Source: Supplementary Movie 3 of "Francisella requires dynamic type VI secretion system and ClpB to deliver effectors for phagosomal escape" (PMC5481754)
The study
The authors film fluorescently tagged proteins in live Francisella novicida U112, a rod-shaped intracellular pathogen, to study its non-canonical type VI secretion system (T6SS) and the general-purpose unfoldase ClpB.

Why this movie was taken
To follow a T6SS sheath protein and ClpB in the same living bacteria, outside host cells (the methods describe imaging bacteria on agarose pads at 37 °C). IglA-sfGFP (green) reports the sheath protein IglA, a TssB homologue; ClpB-mCherry2 (magenta in the frames) reports ClpB, tagged at its native locus. Both are merged with phase contrast (grey). Three strains are shown, two fields each: iglA-sfGFP clpB-mCherry2; the same with pdpB deleted (pdpB encodes the TssM homologue, a T6SS structural component); and clpB-mCherry2 alone, without GFP. Clips appear to play one after another, with number and strain printed at bottom left. Each lasts 5 min, one frame per 30 s; the printed clock runs 0 to 300 s, apparently restarting for each clip. Field 39 x 26 µm.

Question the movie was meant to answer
Where are IglA and ClpB in the cells over time, how do their signals relate to each other, and does this differ between the strains?

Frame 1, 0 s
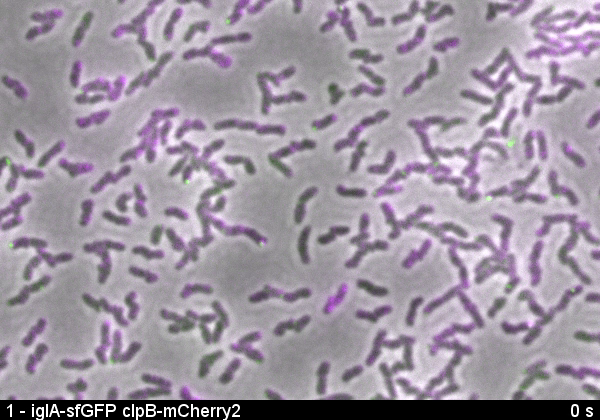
These Francisella novicida rods carry a type VI secretion system, a contractile nanomachine that the bacterium needs to escape the phagosome and reach the host cytosol. In T6SSs generally, a membrane complex (including TssM, here PdpB) anchors a baseplate, from which TssB-TssC subunits, here IglA-IglB, polymerise as a sheath around an inner tube. The sheath contracts within milliseconds, driving the tube outward, and an AAA+ unfoldase then recycles its subunits. Canonical systems use the dedicated unfoldase ClpV, which Francisella lacks, so the general disaggregase ClpB is a candidate for that job. The movie tests whether ClpB gathers on IglA structures, when it does so, and whether this depends on PdpB.

At 0 s, a minority of cells have concentrated IglA-sfGFP into one compact focus, commonly at or near a pole, which probably marks an assembled or contracted sheath; a single frame cannot say which. Most cells show only weak, dispersed signal, consistent with unassembled subunits. ClpB-mCherry2 is spread through the cytoplasm, uneven within cells and varying between them, as expected of a protein with general proteostasis duties. In one chain's terminal cell, ClpB looks enriched beside the polar IglA focus, a hint of recruitment that the following frames must test.

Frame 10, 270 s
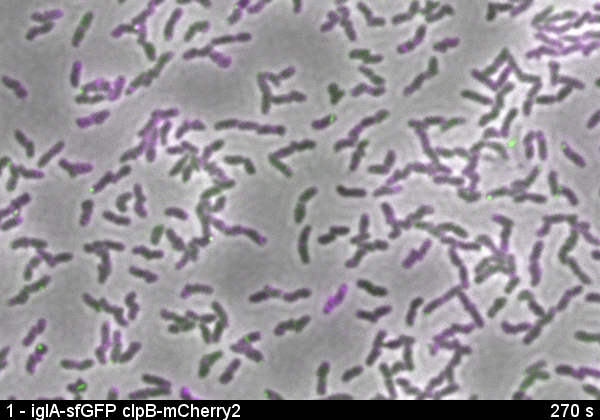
Cells are cycling their sheaths: IglA assembles, becomes compact and then disperses, and ClpB arrives at the compact stage. In the central chain, one cell starts an IglA spot at 90 s and extends it into a streak by 150 s, still without ClpB. By 180 s the streak is a compact bright focus and ClpB already overlaps it, staying there through 270 s. A cell near the top edge shows IglA at 30 s, a streak at 60 s and a compact focus with ClpB at 90 s; ClpB peaks at 120 s, outlasts most of the IglA until about 180 s, and both are gone by 240 s. About two thirds of the foci that form during the clip gain ClpB by 270 s, typically 60 s after IglA first appears. This order suggests that ClpB binds contracted rather than extended sheaths, although contraction itself is too fast to see at 30 s sampling.

The terminal cell's mixed polar focus, the earlier hint of recruitment, weakens from about 90 s and is almost gone by 210 s, as expected if ClpB dismantles it and frees subunits. Fresh IglA structures in other cells at 270 s, some without obvious ClpB, show that assembly continues asynchronously.

Two bright IglA spots persist throughout; the larger, beside pale cells, is probably aggregate or lysis debris. The general dimming of ClpB is probably bleaching.

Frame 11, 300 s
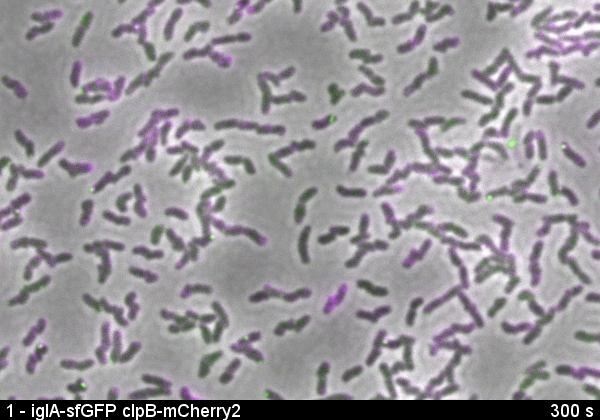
Several cells reach the compact, ClpB-bound step of the sheath cycle within this single 30 s interval. In a small isolated cell cluster, the elongated IglA structure present at 270 s is now a compact bright focus and ClpB has gathered on it, as expected if an extended sheath contracted and was recognised between frames. Polar or junctional IglA in a few other cells, such as a rod near the larger persistent spot, gains ClpB over the same step. In each, IglA was visible first, so recruitment follows assembly, and at most about 30 s separates the change in shape from ClpB's arrival.

Other cells are at different steps. A lone short rod keeps its IglA band and lengthens it slightly without ClpB, so an extended sheath does not seem to attract the unfoldase. In the central chain, ClpB weakens on the compact focus while IglA remains bright, which suggests that ClpB can leave before the sheath protein is fully cleared, although ClpB bleaching may contribute. Most cells still hold dispersed IglA and ClpB, and the two persistent bright spots remain, supporting their separation from the cycling sheaths.

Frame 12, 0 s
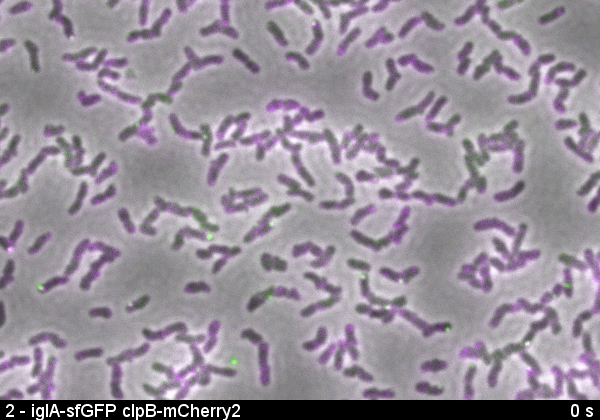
The clip now switches to a second field of the same iglA-sfGFP clpB-mCherry2 strain and the clock restarts, so these are different bacteria and nothing here continues the earlier cycles. The population repeats the earlier pattern: a minority of cells hold a compact IglA focus, mostly at poles or cell junctions, while the rest keep IglA dispersed. Finding cells at different stages in a fresh field supports unsynchronised sheath cycling.

The stages may already differ between cells. At one chain's end, a cell has a polar IglA focus with no obvious ClpB, and another chain cell carries a short IglA streak across its width, possibly an extended sheath. A few other foci look whitish, as expected if ClpB has joined contracted IglA, though bright phase contrast at cell junctions could mimic this. ClpB is otherwise cytoplasmic and somewhat stronger than at the end of the first clip, consistent with bleaching there. Later frames must show which foci turn over.

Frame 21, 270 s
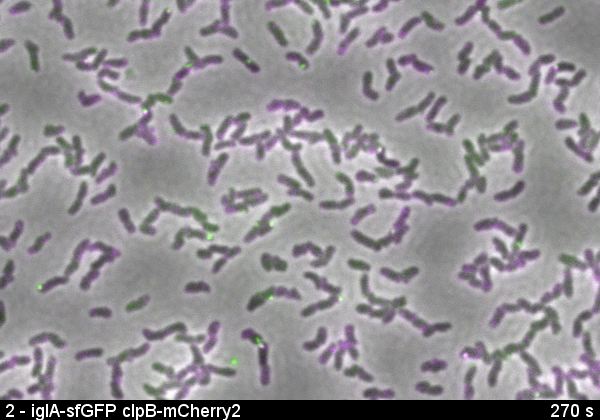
Individual cells here go through the whole sheath cycle, strengthening the order of assembly, collapse, ClpB recruitment and loss. The chain cell with the IglA streak across its width has a longer streak at 30 s. At 60 s it is shorter and brighter and ClpB is joining; at 90 and 120 s it is a compact focus rich in both proteins. ClpB still marks the small remnant at 180 s, and both are gone by 210 s. Contraction followed by ClpB-driven disassembly would explain this. The polar focus at the chain's end, without obvious ClpB at 0 s, turns paler by 30 s and fades by 180 s.

Another cell separates the steps better: IglA gathers and lengthens at 90 to 150 s, ClpB joins strongly by 180 s, and at 270 s the IglA has dropped to about half or less while most of the ClpB remains. ClpB may therefore stay until little substrate is left. Near the bend of a short chain, two adjoining IglA structures are present at 270 s, and ClpB marks only the more compact one, again arguing that it selects the contracted state.

New IglA structures at 270 s, including in isolated cells and a crowded cluster, show assembly continuing. A few foci barely change, and may be stalled sheaths or aggregates.

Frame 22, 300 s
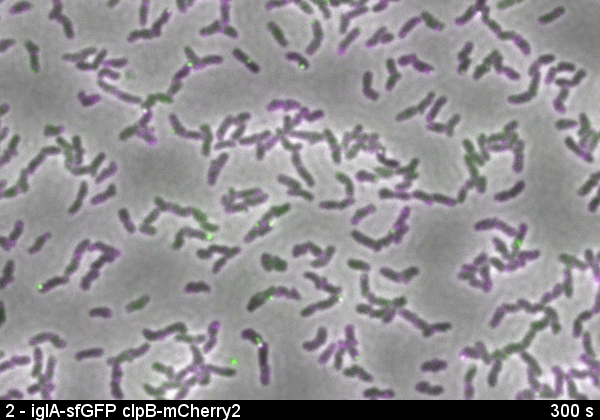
Sheath turnover continues here to the end of the clip, and some cells pass from the extended to the compact, ClpB-bound state within this 30 s interval. At a junction in an upper chain, IglA that was elongated at 270 s is now a brighter compact focus with ClpB just gathering on it, as expected after contraction. The IglA focus in one short cell near the top also gains ClpB. A new IglA focus appears at the end of another cell, probably fresh assembly.

In the crowded cluster, a cell's IglA signal becomes brighter and stays broad, without ClpB, suggesting that subunits are still joining an extended sheath. A whitish spot in the central crowd is further along: it had just gained ClpB at 270 s and now both signals fall, consistent with early disassembly. The focus that had lost much of its IglA by 270 s still carries ClpB, perhaps slightly less. Where two IglA structures adjoin in a short chain, ClpB remains on the compact one only. Several polar IglA foci barely change, so the dwell time before disassembly probably varies, or some are stalled sheaths or aggregates.

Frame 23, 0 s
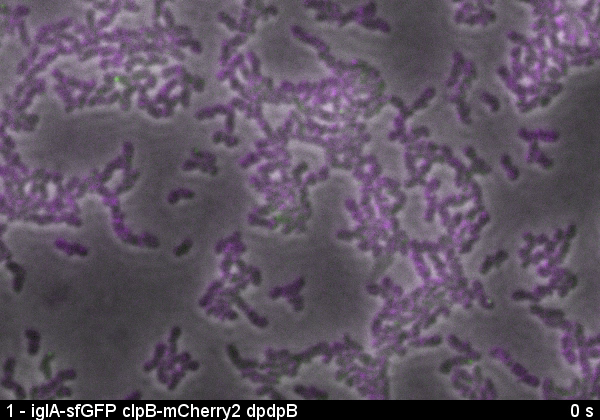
The clip switches to bacteria lacking PdpB, so these are different cells and the clock restarts. Without this TssM homologue, the membrane complex that normally anchors the baseplate should be incomplete, and IglA would have no proper site on which to start a sheath. In keeping with that, nearly all cells here keep IglA-sfGFP weak and dispersed, and the bright polar foci and streaks of the parent strain are largely missing. ClpB-mCherry2 remains spread through the cytoplasm, patchy and variable between cells, with no clear gathering at one site, as expected if it has no contracted sheaths to bind.

A few small IglA spots remain, notably in the upper crowded group. They could be aggregates or rare unanchored assemblies; only their behaviour over time can tell. Denser packing and different brightness scaling could hide faint foci, so the fluorescence levels should not be compared directly between strains.

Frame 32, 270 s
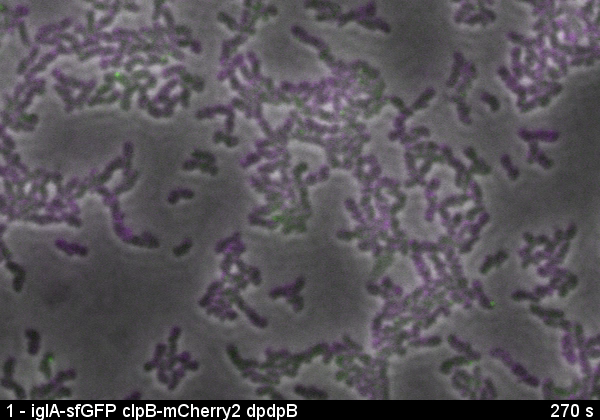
Without PdpB, the bacteria show no recognisable sheath cycle over 270 s, a period in which the parent strain ran through assembly, collapse and loss. IglA-sfGFP stays dispersed in nearly every cell; no cell builds a streak that collapses into a focus, and ClpB gathers at no clear site. This fits the TssM homologue being needed to start or stabilise a sheath, leaving ClpB with no contracted substrate, although very short-lived or faint assemblies could be missed.

The few IglA spots do not behave like cycling sheaths. The one in the upper crowded group persists throughout without obvious ClpB, and a small spot at the tip of a chain remains and looks somewhat clearer at the end. Both are probably aggregates or stalled, unanchored assemblies.

ClpB dims gradually across the whole field, most likely through bleaching, which makes the dispersed IglA stand out more; that shift need not mean that cells are making more IglA.

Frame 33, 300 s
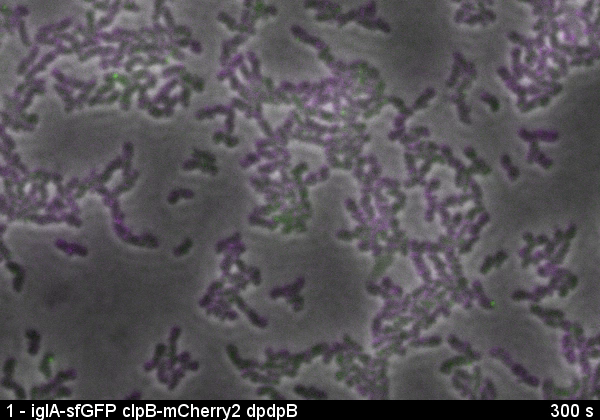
The pdpB-deleted bacteria end the clip as they began, with IglA mostly unassembled and ClpB gathering nowhere evident. No cell gains a streak, collapses one into a focus or recruits ClpB over this interval, whereas in the parent strain some cells changed stage within a single 30 s step. The sheath protein is clearly present, since one crowded group keeps a relatively strong but diffuse IglA signal. A lack of subunits is therefore an unlikely cause; more probably the incomplete membrane complex cannot support a lasting, contractile sheath. ClpB may hide part of what happens here: in another movie of this study, pdpB-deleted cells that also lack ClpB hold many bright IglA foci, so IglA can still gather without PdpB. Either ClpB normally clears such assemblies, or IglA aggregates when ClpB is missing.

The few IglA spots stay in place, including those in the upper crowded group and at the chain tip, and still attract no obvious ClpB. Their small brightness changes are no larger than frame-to-frame flicker. Stable aggregates or stalled assemblies remain the best reading, and the absence of ClpB suggests that IglA clustering alone is not always enough to recruit it.

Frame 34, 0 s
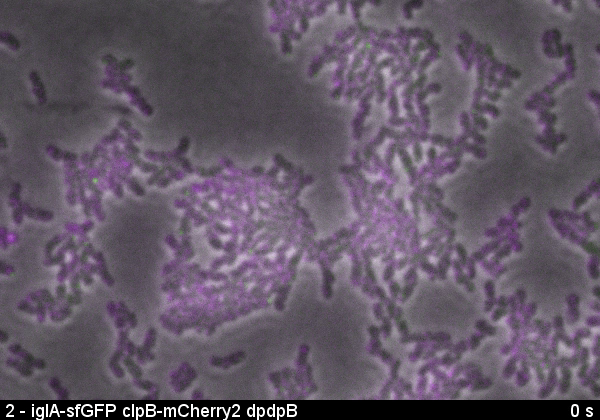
The clip moves to a second field of the pdpB-deleted strain, so these are different bacteria and the clock restarts. They repeat the earlier defect: almost every cell, whether isolated, in a chain or in a dense microcolony, keeps IglA-sfGFP weak and dispersed, with none of the bright polar foci or streaks of the parent strain. A second field supports a general failure to start or stabilise sheaths without the TssM homologue.

The exceptions are a few tiny IglA spots, the clearest in a crowded group, without obvious ClpB; later frames must show whether they persist like those in the first field. ClpB-mCherry2 is again cytoplasmic and variable, and stronger than at the end of the last clip, consistent with bleaching there. At the field's edge, ClpB fills a round body about as wide as a cell, without evident IglA. This body is much paler in phase contrast than the rod beside it, so it is probably a damaged or out-of-focus cell, or material released from one, rather than a focus inside a healthy bacterium.

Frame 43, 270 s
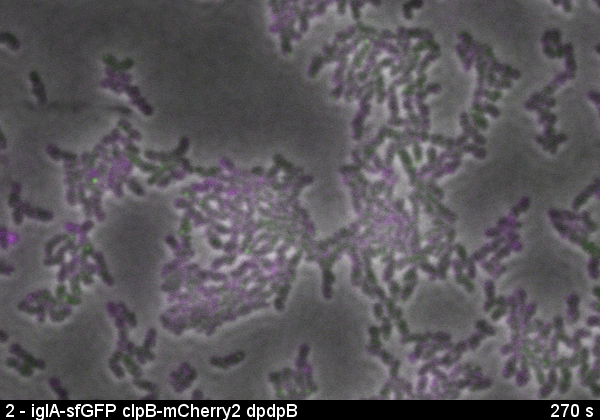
Bacteria lacking PdpB again go 270 s without a recognisable sheath cycle, so this second field matches the first. IglA-sfGFP stays dispersed in nearly every cell, no streak forms and collapses into a focus, and ClpB gathers on no IglA structure. Losing the TssM homologue therefore seems to block sheath initiation or stabilisation across the population, although brief or faint assemblies could be missed, especially in the dense microcolonies.

The clearest IglA spot, in a crowded group, stays in the same place throughout with little change in strength and attracts no obvious ClpB, which favours an aggregate or stalled assembly. The pale, ClpB-filled body at the field's edge also stays unchanged in place and size, apart from slight dimming. Such persistence sets it apart from ClpB visiting a sheath and fits a damaged or out-of-focus cell, though its identity is unknown.

ClpB dims gradually across the field, again probably through bleaching. This exposes cell-to-cell differences in diffuse IglA, which need not mean new synthesis.

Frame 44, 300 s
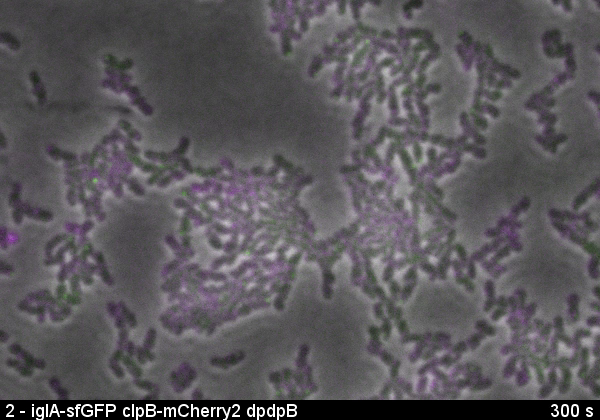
The pdpB-deleted bacteria finish this second clip without a visible step of the sheath cycle: IglA-sfGFP stays dispersed in nearly every cell, and no streak, bright polar focus or ClpB gathering on IglA appears between 270 and 300 s. Faint IglA specks in the dense microcolony shift no more than frame-to-frame noise, so they are not evidence of assembly.

The IglA spot in the crowded group holds its position and, within normal flicker, its strength, still without obvious ClpB. The pale, ClpB-filled body at the field's edge is unchanged and says little about ClpB function, because it may not be a healthy cell. ClpB remains present in the cytoplasm of this strain, so its failure to form foci is not due to loss of the protein. More probably, ClpB lacks a contracted sheath to bind. These images cannot exclude a more direct role for PdpB in recruiting ClpB, because the deletion removes recognisable sheaths and ClpB recruitment together.

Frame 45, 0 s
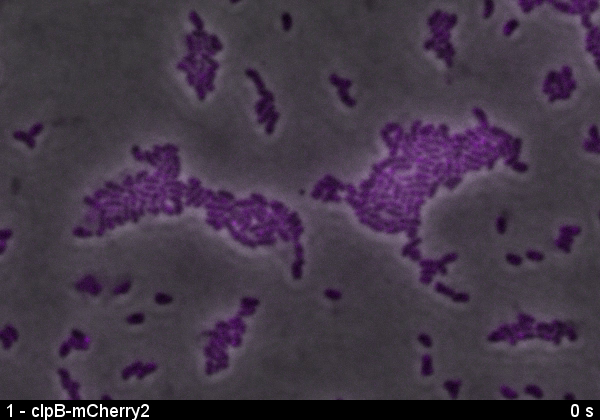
The clip switches to bacteria carrying only ClpB-mCherry2, so these are new cells and the clock restarts. Their IglA is untagged and PdpB is intact, so they should still assemble and contract sheaths, but now only ClpB could reveal them. This strain tests two things: whether ClpB still gathers into foci when no sfGFP is fused to the sheath, and whether the signal assigned to IglA really comes from the fusion. No IglA-like foci or diffuse sfGFP signal are evident, which argues against autofluorescence or ClpB-mCherry2 bleed-through, provided the channel is displayed comparably.

ClpB fills the cytoplasm of nearly every cell, in isolated rods and microcolonies alike, consistent with its general proteostasis role. A few cells show small local enrichments, one in a small group and another inside a microcolony. These could be ClpB on contracted sheaths or on misfolded protein; with sheaths unlabelled, only appearance and loss over time can hint at which.

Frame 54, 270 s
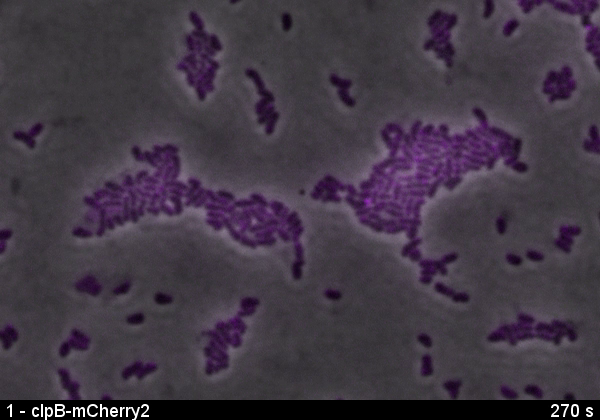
ClpB gathers briefly into foci in a few of these cells and then disperses, although their IglA carries no sfGFP. The enrichment in the small group, present at 0 s, remains at 60 s and is gone by 90 s. In the large microcolony, one cell has a compact ClpB focus at 60 s that is lost by 90 s, and another has one at 90 s that is lost by 120 s. A third, near the microcolony's edge, appears by 240 s and persists at 270 s.

This turnover resembles the ClpB step of the sheath cycle, and PdpB-deficient cells showed no comparable coming and going. ClpB is therefore probably visiting contracted untagged sheaths, so neither the sfGFP fusion nor GFP bleed-through is needed to explain its foci. Misfolded protein remains possible because the sheaths are invisible here, and the single-frame foci are weaker evidence. Most cells keep ClpB dispersed; its overall dimming again suggests bleaching.

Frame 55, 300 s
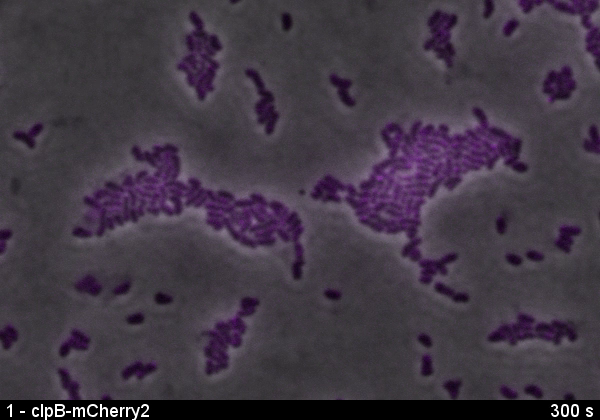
ClpB leaves one site and gathers at others within this single 30 s interval, so its visits to discrete sites continue in cells whose IglA carries no sfGFP. The bright ClpB focus near the large microcolony's edge, present from 240 s, is gone at 300 s. A weaker focus now appears in a different cell nearby, and a small one appears at the outer tip of a cell in the separate round cluster.

Loss of the first focus while neighbouring cells stay in place and keep their signal argues against bleaching or a general focus shift. Its lifetime lies between 30 and 90 s at this sampling, comparable to the shorter ClpB visits seen on tagged IglA, so ClpB was probably dismantling a contracted, unlabelled sheath and then dispersed. The new foci may be the same step starting elsewhere, but with single-frame evidence and no sheath marker, brief binding to misfolded protein remains possible. Most cells keep ClpB dispersed.

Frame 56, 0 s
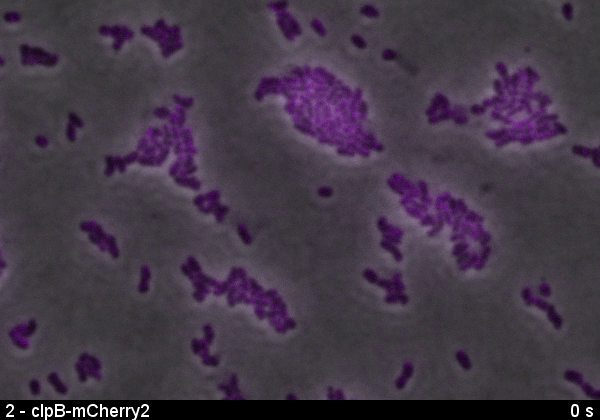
The clip switches to a second field of the clpB-mCherry2 strain and the clock restarts, so these are different bacteria and the ClpB foci that had just appeared cannot be followed further. Here ClpB is spread through the cytoplasm of nearly every cell, in single rods, short chains and microcolonies, and no cell shows a focus as distinct as the one seen late in the first field. A cell in a small group near the field's lower left corner holds somewhat more ClpB than its neighbours, but this looks like a cell-wide difference rather than recruitment to one site.

Few or no foci at one instant is expected if ClpB visits contracted sheaths only briefly and in few cells; it does not mean the untagged, PdpB-intact T6SS is idle. As in the first field, no IglA-like signal is evident, again supporting the sfGFP fusion as its source. Paler microcolony centres probably reflect phase contrast among packed cells, not ClpB enrichment.

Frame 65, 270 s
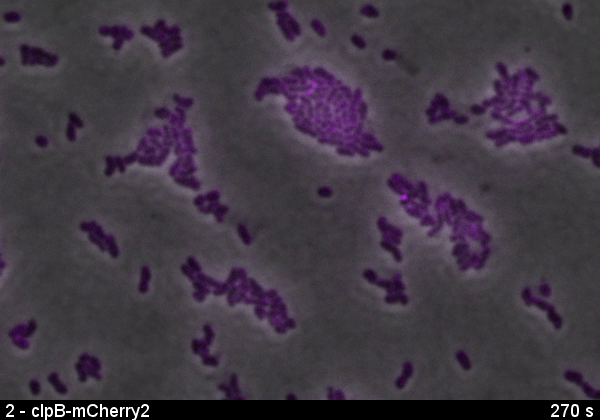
ClpB makes brief visits to discrete sites in many different cells of this field, bearing out the idea that its near absence of foci at 0 s did not mean an idle T6SS. A lone cell has a ClpB focus at its pole at 30 s only; it is lost by 60 s. A cell in a small group gains its own focus at 60 s, which brightens at 90 s and is gone by 120 s. At the edge of the ring-shaped microcolony, a focus appears at 120 s, persists at 150 s, is weaker at 180 s and is no longer distinct at 210 s. In an isolated pair of cells, a focus near the junction is visible at 120 s only. At 270 s a bright one stands in the adjoining part of the ring-shaped microcolony, with weaker ones in the largest microcolony.

This asynchronous turnover, against gradual cytoplasmic dimming from probable bleaching, matches the first field and contrasts with the pdpB mutant. Most visits last from under 60 s to about 90 s. ClpB is therefore probably taking apart contracted, untagged sheaths and then dispersing. Without a sheath marker, misfolded protein cannot be excluded, and the faintest spots in crowded cells are uncertain.

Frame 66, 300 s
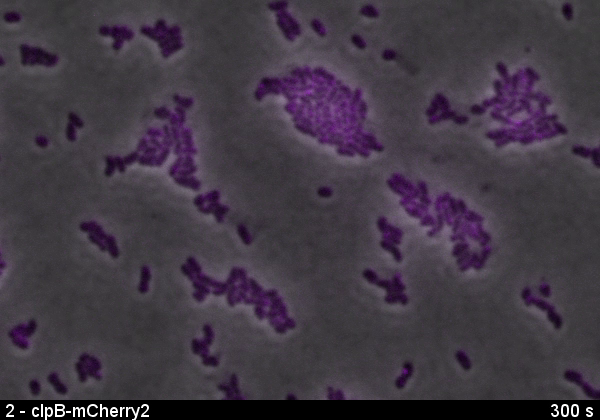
ClpB lets go of one site within this 30 s step and probably gathers at another, so its brief visits continue to the clip's end in cells with untagged IglA. The bright ClpB focus in the adjoining part of the ring-shaped microcolony, distinct at 270 s, is gone at 300 s. Neighbouring cells stay in place and keep their cytoplasmic signal, so bleaching or a focus shift is an unlikely cause. ClpB has probably finished with a contracted sheath and dispersed, although the untagged sheath itself cannot be seen.

In the largest microcolony, the brighter of two neighbouring ClpB spots also fades into its crowded background, while the weaker one is still there. In the isolated pair that had a brief focus at 120 s, ClpB gathers near the junction again, slightly displaced from the first site. A second sheath being dismantled there would explain this, and return to a favoured site at the poles where the two cells meet is a guess. With only one frame, brief binding to misfolded protein is equally possible. Most cells keep ClpB dispersed, as expected if few sheaths are being dismantled at once.

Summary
Francisella builds its T6SS by polymerising IglA-containing sheath, which contracts and is then dismantled so that subunits can be reused. In the parent strain, a minority of cells concentrated IglA, mostly at poles or junctions, each on its own schedule. In field 1, a spot at 90 s grew to a streak by 150 s and at 180 s was a compact focus already overlapped by ClpB. In field 2, a streak at 30 s shortened and gained ClpB at 60 s, was a compact, ClpB-rich focus at 90 to 120 s and was gone by 210 s. ClpB typically joined about 60 s (30 to 120 s) after IglA first became visible, once the structure was compact. ClpB therefore probably binds contracted sheaths and helps disassemble them, although contraction itself was too fast to resolve. Without PdpB, IglA stayed dispersed apart from a few persistent spots, and ClpB gathered on none of them through 300 s. In cells with untagged IglA, ClpB still formed brief foci, such as one present at 240 to 270 s and gone at 300 s in field 1, probably on unlabelled sheaths.

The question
The movie answers this partly. Where the proteins are and how strains differ is fairly clear: parent cells form changing IglA foci and streaks (both fields, 0 to 300 s), while pdpB-deleted cells keep IglA largely dispersed and show no recognisable cycle (both fields). ClpB is cytoplasmic in all strains and joins most newly formed IglA foci of the parent strain, after IglA appears (about 35 of 40 across both fields by 300 s; some were still extending). The ClpB-only strain shows transient foci without sfGFP. The order is sampled only every 30 s in merged images, but early IglA streaks show no ClpB rise, so pale phase contrast alone does not explain the overlap. Colocalisation does not prove that ClpB performs disassembly. Another movie of the study supports that role: cells lacking ClpB accumulate bright IglA foci that mostly stay for 5 min, as in the published finding that ClpB is needed for disassembly (PMC7182274).

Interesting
First, IglA structures lie mostly at poles or cell junctions, in line with a review that describes F. novicida sheaths as polar (PMC5924787), although a few streaks here cross the cell width. I am moderately sure of the location, less of the cause. Mapping foci against pole age and a tagged membrane-complex protein would test it.

Second, ClpB and IglA need not leave together. In parent field 2, one focus had lost about half or more of its IglA by 270 s while most of its ClpB remained; in field 1, the central focus kept bright IglA at 300 s while ClpB weakened. ClpB may stay on remnants of some sheaths and stop early on others; bleaching of either tag could contribute. Confidence is low, from a few cells. Faster imaging with tags swapped, plus labelled IglB, would help.

Third, in the pdpB mutant, persistent IglA spots lacked obvious ClpB, so ClpB may distinguish contracted sheath from other IglA clusters. Yet in another movie of the study, cells lacking both PdpB and ClpB hold many bright IglA foci. ClpB may thus clear unanchored IglA assemblies too quickly to see, or IglA may aggregate when ClpB is missing. Confidence is low to moderate. Non-contractile sheath mutants, faster imaging and aggregate markers could separate these possibilities.

